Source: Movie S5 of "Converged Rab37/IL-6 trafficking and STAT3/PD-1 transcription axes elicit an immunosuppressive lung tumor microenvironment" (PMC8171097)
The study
Rab GTPases regulate vesicle trafficking. The authors use Rab37 knockout mice, cultured macrophages and patient samples to ask whether Rab37 has a role in how macrophages release IL-6, and what this means for the immune environment of lung tumours.

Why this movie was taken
It is the empty-vector control, without introduced Rab37, of a pair; the other movie shows cells expressing wild-type Rab37. Living RAW264.7 mouse macrophage-line cells carry the empty vector and GFP-tagged IL-6 (green). TIRF microscopy selectively shows labelled vesicles close to the plasma membrane. The caption lists 491 and 561 nm lasers, but only green is evident in the frames seen. Single panel; the printed clock runs from 0 to about 46 s. The caption says one image every 3 s, but the file has 308 frames, about 0.15 s apart by the clock. Scale bar 20 µm.

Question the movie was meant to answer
How do the IL-6 signals near the cell surface behave over time in control cells: where are they, do they move, and does their brightness or number change?

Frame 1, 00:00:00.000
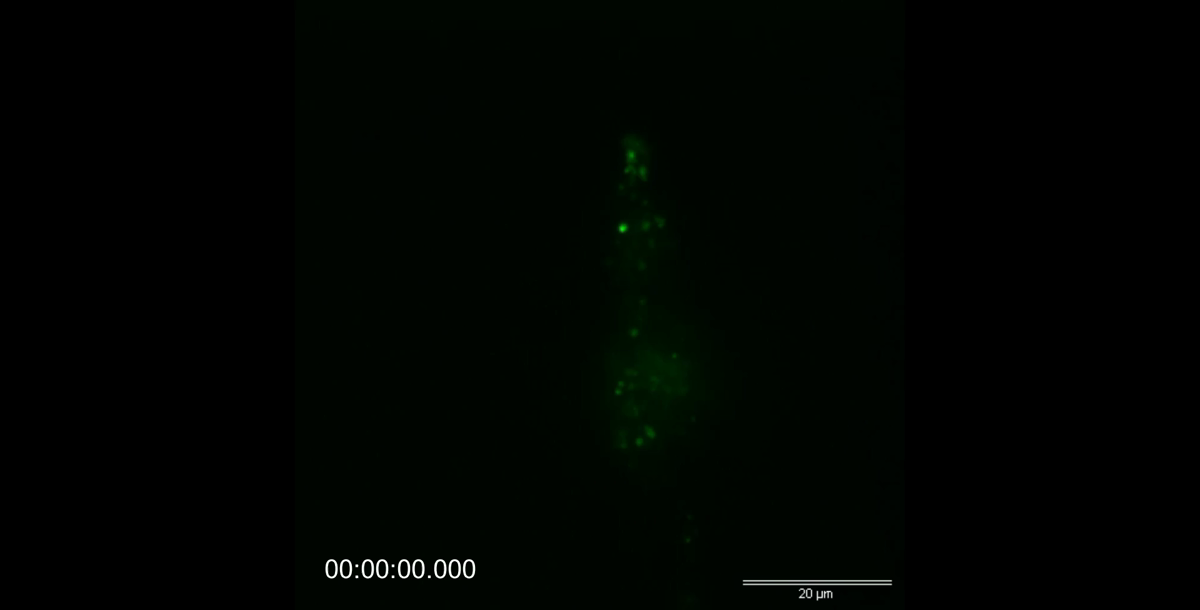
The macrophage is a professional cytokine secretor. IL-6 is a soluble cargo that enters the ER, passes through the Golgi and leaves in membrane carriers; work in other macrophage studies shows that it can travel via recycling endosomes on its way to the plasma membrane [PMC4209870]. Rab GTPases help carriers move, tether and dock, and this study asks whether Rab37 does so for IL-6. These control cells carry only empty vector, so they show the baseline set by whatever Rab machinery RAW264.7 cells already have. TIRF favours carriers within roughly 100-200 nm of the membrane. A carrier that fuses should brighten briefly and then vanish quickly as its soluble cargo escapes, as a soluble GFP cargo does in other cells [PMC7710357], whereas one that moves inward should simply dim.

At the start, the cell already holds a modest pool of IL-6-GFP near its adherent surface: about thirty discrete puncta of unequal brightness. They lie in a broad cell body and along a tapering extension about 25 µm long, clustering at its far end, with one especially bright punctum partway along. A few faint puncta also lie 8-20 µm beyond the opposite end of the body, probably in a thin process. Either process could instead belong to a neighbouring cell. Larger spots are probably clustered carriers or endosomes. Diffuse signal in the body probably comes from IL-6-GFP deeper in the secretory pathway. A single frame cannot show whether any carrier is docked, moving or fusing.

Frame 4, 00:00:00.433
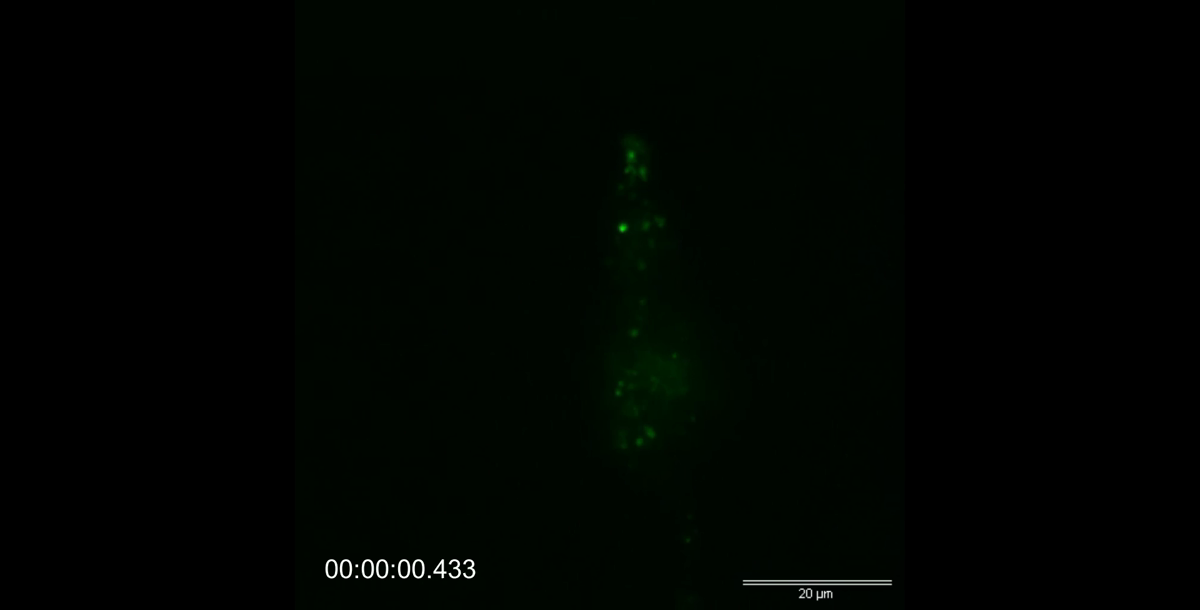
The IL-6 carriers stay in place over this first 0.4 s. The puncta in the cell body, the cluster at the end of the extension and the single brightest punctum keep their positions and relative brightness. No carrier flares and spreads as a fusing one might, and none clearly arrives or leaves.

The interval is short but still informative. In other cells, kinesin or dynein moves vesicles along microtubules at roughly 1 µm/s, so a carrier on a sustained run would have shifted about 0.4 µm, close to the smallest step that can be followed here. Long, fast runs therefore seem absent among the brighter carriers, which are probably tethered, held in cortical actin or paused between runs. Docking cannot be told apart from these states, and slow drift or infrequent release would not show in so brief a window. Slight wavering of the dimmest puncta is no larger than frame-to-frame flicker.

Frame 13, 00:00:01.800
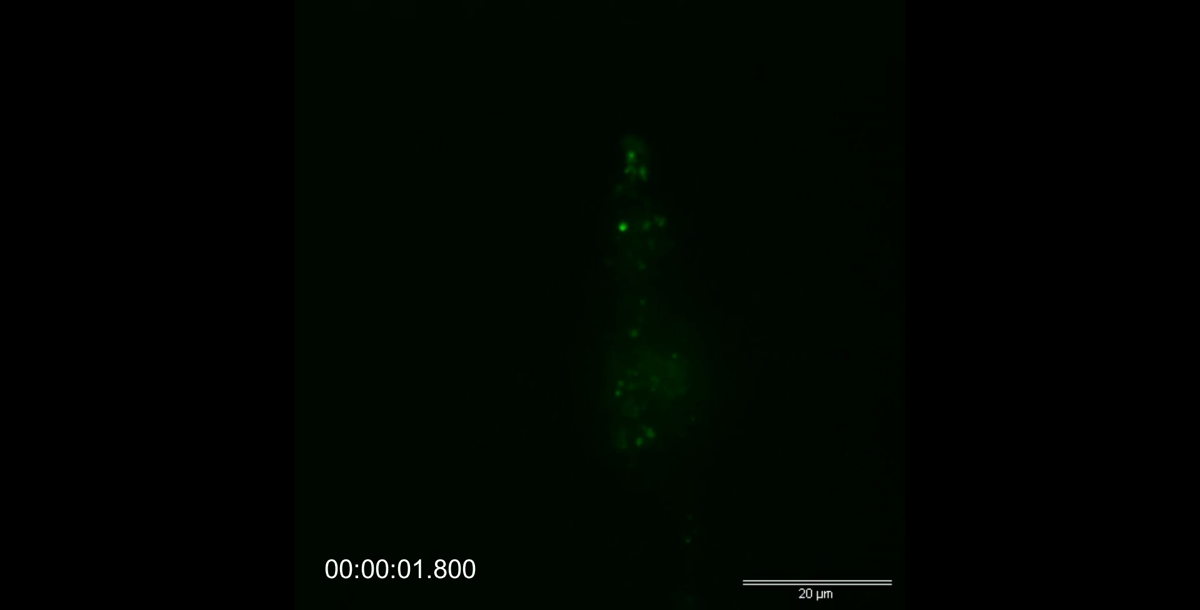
The IL-6 carriers remain held in place for another 1.4 s, and this longer window makes the case for tethering or confinement stronger. A carrier on a sustained motor-driven run at about 1 µm/s, typical of other cells, would now have travelled more than 1 µm. Yet the brightest punctum, the cluster at the tip of the extension and the paired puncta at the edge of the cell body all keep their positions to within a few tenths of a micrometre. Slower creep or rocking in place could still escape notice.

A few of the faintest puncta in the cell body, including one at its lower margin, become slightly dimmer and less distinct. None of them flares or spreads first, so nothing here points to fusion and IL-6 release. Slight inward movement, photobleaching or video compression could each explain so small a loss. The near-membrane pool in this control cell is therefore essentially stable so far, with no visible replenishment or discharge.

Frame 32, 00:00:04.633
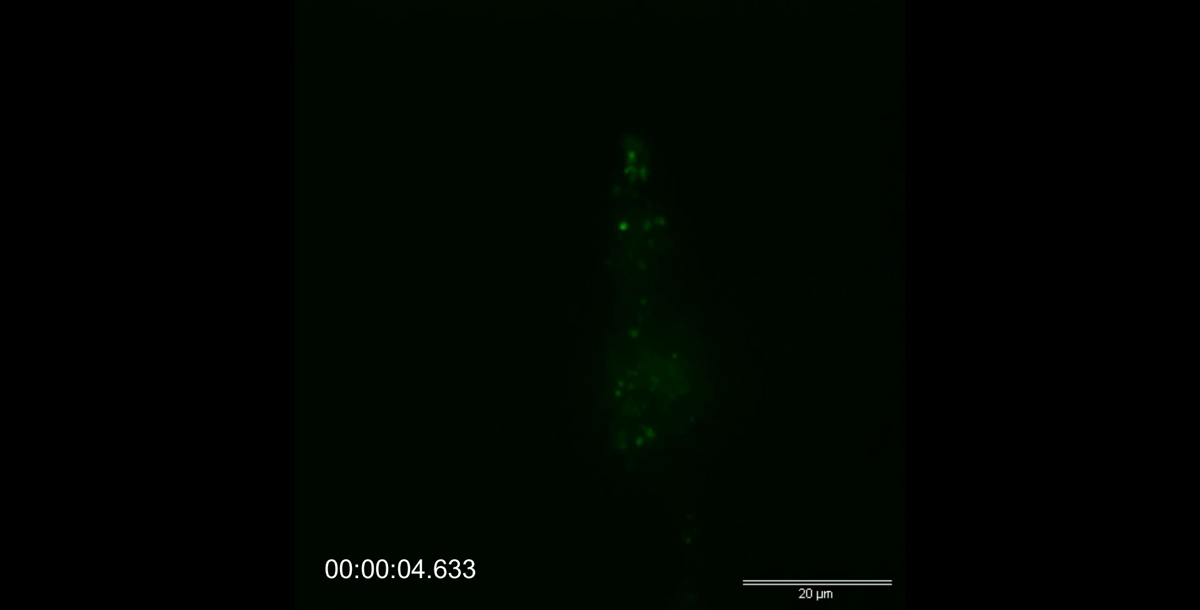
The IL-6 carriers are still held near the membrane after another 2.8 s, so confinement now covers more than 4 s, ample time for a motor-driven run to carry one several micrometres. The paired puncta at the edge of the cell body, those at its lower end and the main members of the tip cluster keep their places.

One faint punctum just behind the tip cluster may be an exception: it has crept about 0.7 µm toward the edge of the extension since the start, roughly half of it in this interval. At 0.1-0.2 µm/s, that is far slower than typical microtubule transport and closer to a loosely tethered carrier creeping through cortical actin.

The brightest punctum loses about a third of its signal in place, while the outer carrier across the extension keeps its brightness. That contrast argues against bleaching or a general focus change. The carrier does not spread or vanish, so it has probably tilted or sunk slightly away from the membrane, although partial release cannot be excluded. No carrier clearly empties its IL-6 or joins the pool, so turnover in this control cell remains low so far.

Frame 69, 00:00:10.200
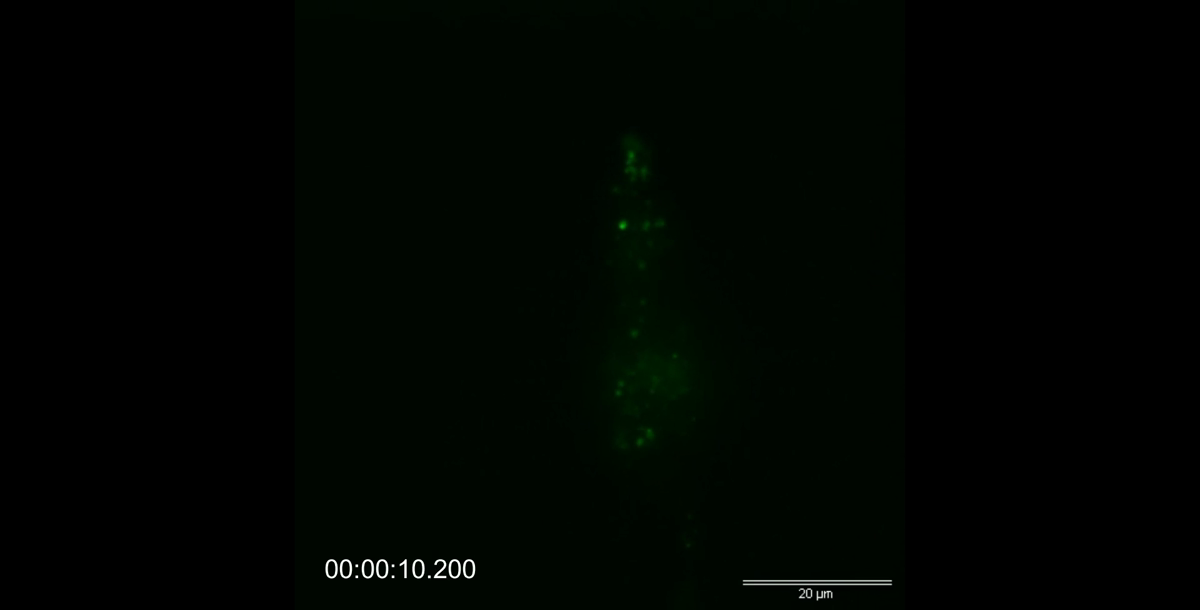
The control cell keeps nearly all its IL-6 carriers confined near the membrane for another 5.6 s, so the longest residence now exceeds 10 s. The brightest punctum, its two neighbours across the extension, the edge pair and the group at the lower end of the body shift by no more than a few tenths of a micrometre. Such small shifts fit tethered carriers jostling in cortical actin. The brightest punctum stays at its reduced level, with no further steady decline.

The faint carrier behind the tip cluster stops creeping but stays near its new place, so it appears to have slipped to another holding site. One faint punctum beyond the body's lower end moves about 0.7 µm farther from the body between roughly 6.0 and 7.7 s, then stays there, suggesting a similar slip in a thin process. Within the tip cluster, individual puncta separate slightly more clearly, probably from local rearrangement rather than new arrivals. No carrier flares and vanishes, so IL-6 release is still not evident, though a quick or dim fusion could be missed.

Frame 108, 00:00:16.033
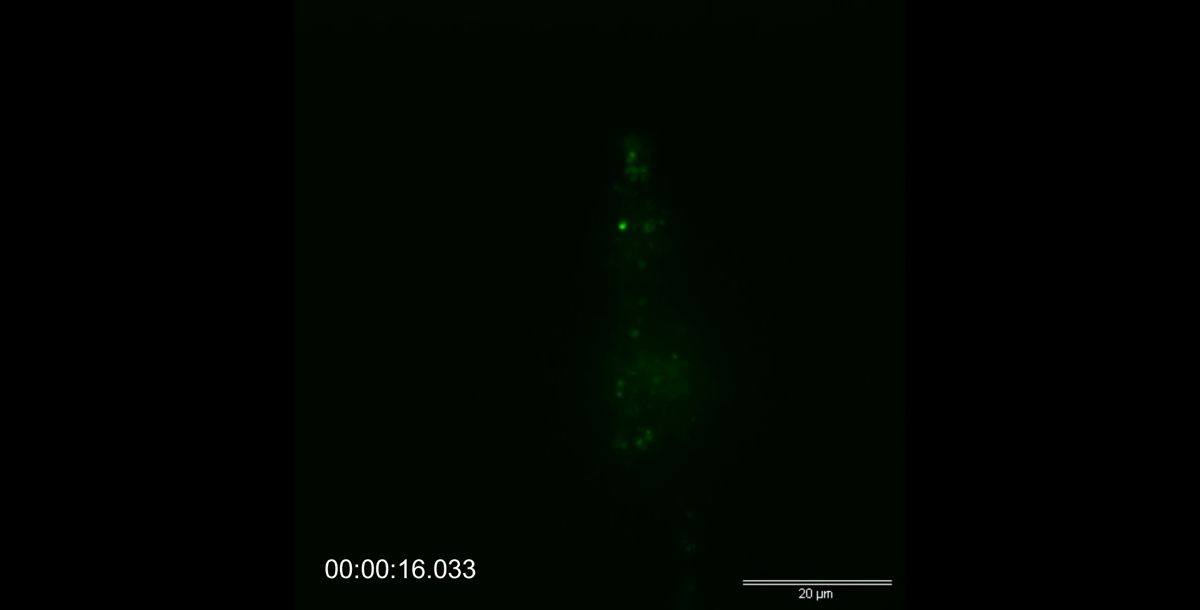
The control cell passes IL-6 cargo sideways between neighbouring carriers near the membrane. Of the two carriers across the extension from the brightest punctum, the outer one is elongated at 10-12 s and then divides at about 13 s. Its inner part moves somewhat under 1 µm toward the inner carrier and joins it by about 15 s, leaving a small outer remnant. The inner carrier becomes broader and gains roughly as much signal as the outer region loses. Such matched changes fit a carrier or endosome splitting and one part docking onto, or fusing with, its neighbour. They fit much less well with release to the medium or sinking out of the TIRF field. Whether the two membranes merge or only touch cannot be resolved.

The brightest punctum regains more than a third of its signal and is again nearly as bright as at the start. Its earlier dimming was therefore reversible, as expected if a tethered carrier tilts or bobs in depth, and bleaching cannot explain it.

The edge pair and the lower group stay within a few tenths of a micrometre of their sites, though one member of the edge pair begins to dim. Some puncta in the tip cluster are harder to separate.

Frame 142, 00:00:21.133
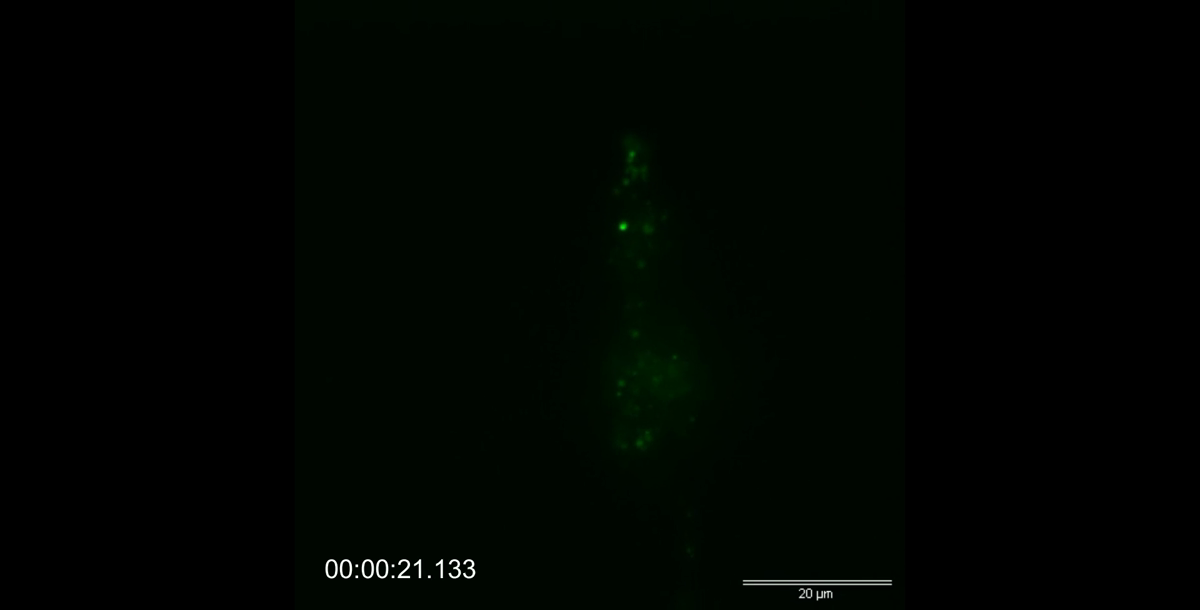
The control cell now adds an IL-6 carrier to its near-membrane pool. Just behind the tip cluster, beside the faint carrier that has been there since the start, a second punctum appears at about 17.9 s, some 0.8 µm away. It brightens more than twofold and moves nearly 1 µm toward the tip cluster, ending almost 2 µm from its older neighbour by 21 s. No run along the extension leads up to it, so it probably came from slightly deeper cytoplasm into the TIRF field. It might also have budded from the older carrier, although that one does not dim. Persistence argues against a fusion flash and fits a carrier becoming tethered.

Loss also continues. A faint carrier in the neck between body and extension shifts about 0.3 µm and dims by roughly a third near 20.5 s. One member of the edge pair drops by about a quarter while its partner does not dim, so bleaching is not the cause. The outer remnant across from the brightest punctum stays weak and sits about 0.5 µm closer to the tip. None flares first, so sinking inward or shifting is more likely than IL-6 release, though a brief fusion could be missed.

The brightest punctum and the lower group remain confined, so exchange is local and slow.

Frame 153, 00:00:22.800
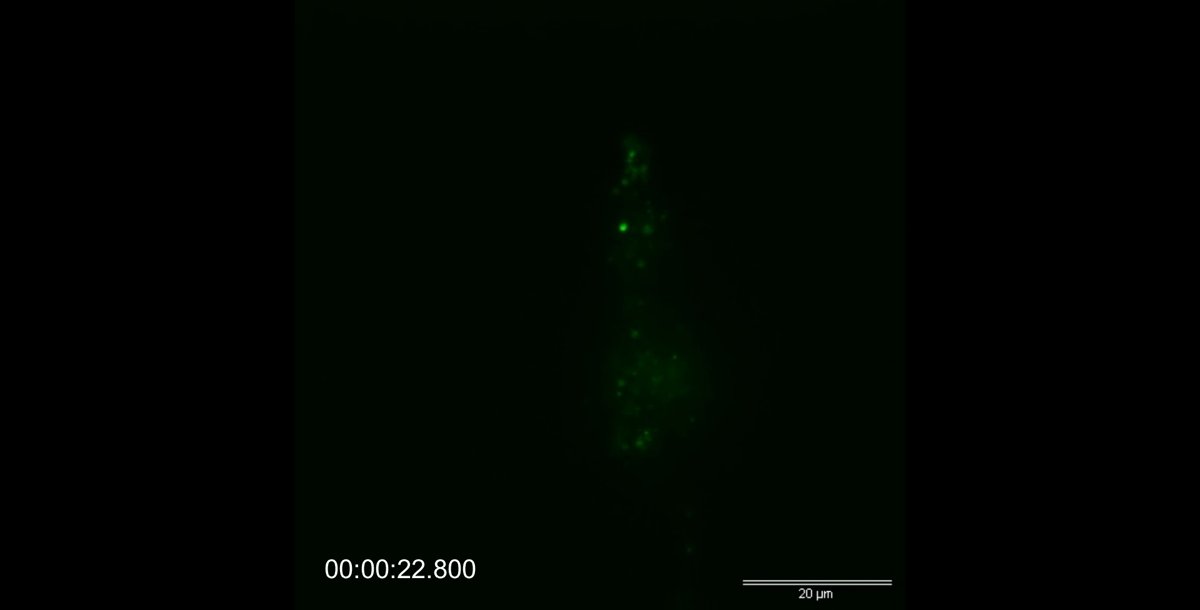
The control cell keeps its IL-6 carriers confined, with no clear gain or loss over this 1.7 s. The carrier that appeared just behind the tip cluster is still there, nearly 2 µm from its older neighbour, about 5 s after it emerged. That strengthens the case that it was captured near the membrane, since a carrier that fused fully on arrival would usually have lost its cargo within about a second. Capture alone does not show that it is primed for fusion.

The brightest punctum, the edge pair and the lower group hold their sites, so the earlier losses were local episodes and not the start of a general retreat. The weak neck carrier changes little, and a dim spot across the extension from the brightest punctum looks slightly sharper, but that is close to flicker. No carrier flares and vanishes, so IL-6 release remains undetected.

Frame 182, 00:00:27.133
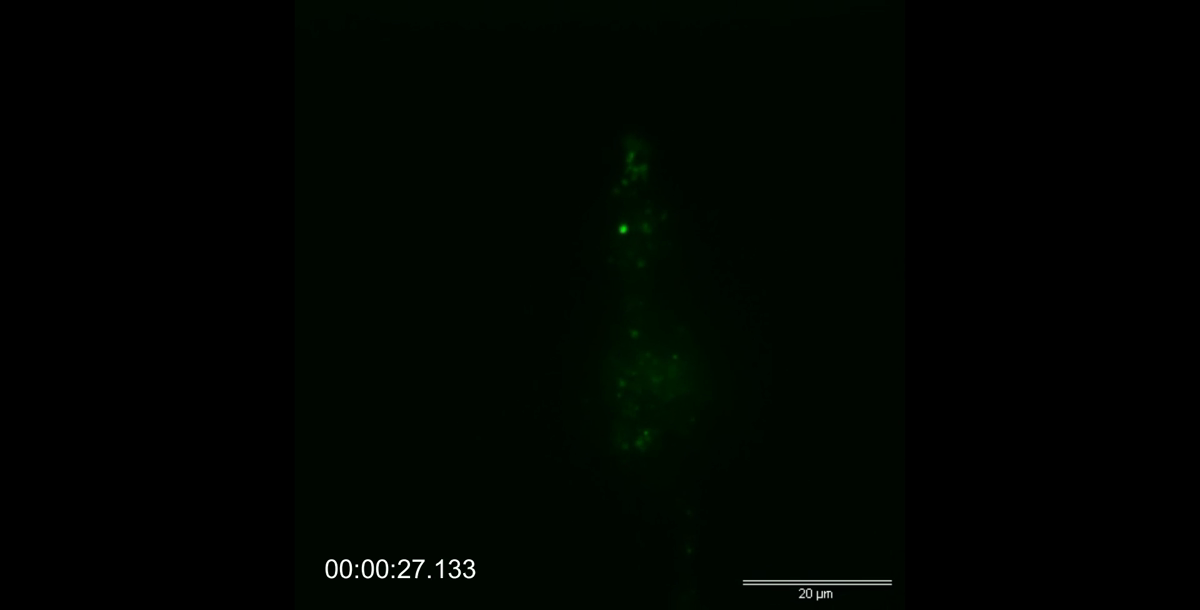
The control cell loses a little more IL-6 from its near-membrane pool while most carriers stay confined. The clearest loss is at the body edge: the already weaker member of the edge pair drops by about 40% over these 4 s, without a flare, and has now lost about two thirds of its starting signal. Its partner, less than 2 µm away, changes little, so bleaching or a focus change cannot explain this. Gradual sinking out of the TIRF field or slow cargo loss could. The inner carrier across the extension from the brightest punctum becomes more compact and uneven between about 23.5 and 25 s but loses only some 15% of its signal, which fits the joined parts settling together. The brightest punctum, if anything, gains slightly.

A faint punctum begins to brighten in place from about 25.5 s, roughly 2 µm farther toward the tip than the inner carrier, and is distinct by 27 s. In the tip cluster, neighbouring puncta look more joined, probably by jostling closer together; true merging cannot be resolved. The newer carrier behind the cluster has stayed about 9 s, extending the evidence for capture without discharge. The lower group holds its sites, and no IL-6 release is evident.

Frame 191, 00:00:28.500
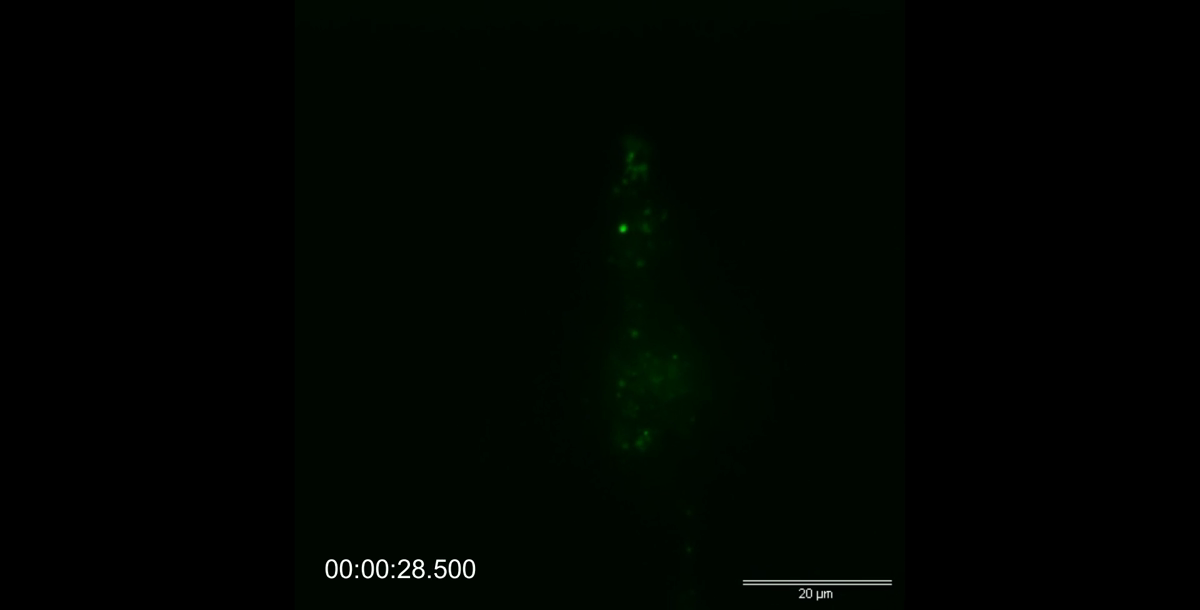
The control cell keeps its IL-6 carriers confined for another 1.4 s while one small gain near the membrane continues. The punctum about 2 µm farther toward the tip than the inner carrier nearly doubles in brightness by 28.5 s. It brightens in place with no carrier running toward it, and has done so steadily for about 3 s, so a carrier has probably been settling deeper into the TIRF field, well beyond flicker. Whether it is captured depends on how long it persists.

The inner carrier itself keeps its signal. The newer carrier behind the tip cluster is still present about 10 s after emerging, beside its older neighbour, and the brightest punctum, edge pair and lower group hold their sites. No carrier flares and vanishes, so IL-6 release remains undetected.

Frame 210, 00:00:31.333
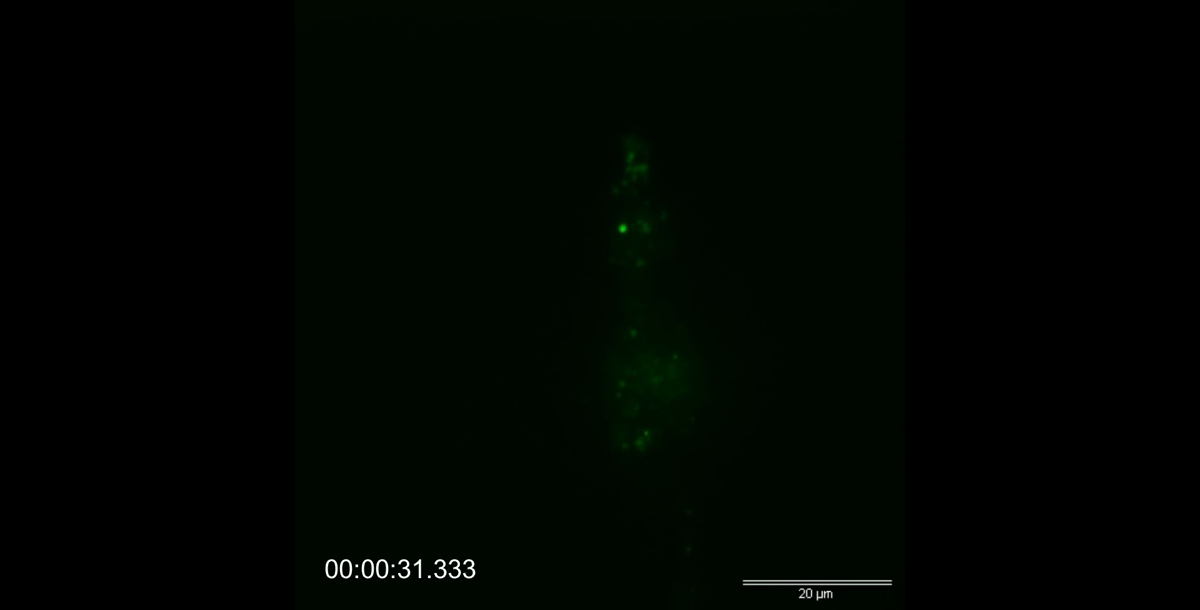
The control cell loses the punctum that had brightened toward the tip from the inner carrier, so that gain was a brief visit rather than lasting capture. It peaks at about 29 s and fades to background between 29.4 and 30.3 s, faster than the earlier fades. As it fades it shifts about 0.3 µm toward the body, and no halo forms around it. A quick step inward is possible. Slow brightening followed by sudden loss is also what fusion would look like if soluble IL-6 escaped into the medium, so this is the most release-like event so far, but it is not proven. A separate weak punctum about 1 µm closer to the tip was already there and remains.

The inner carrier sends a short arm toward the brightest punctum from about 30 s, and the arm ends in a small separate spot by 31 s. This fits a tubule or a carrier pulling away from a cluster. The newer carrier behind the tip cluster has now stayed about 13 s, and the brightest punctum, edge pair and lower group keep their sites. Stable tethering thus coexists with short-lived contacts at the same membrane.

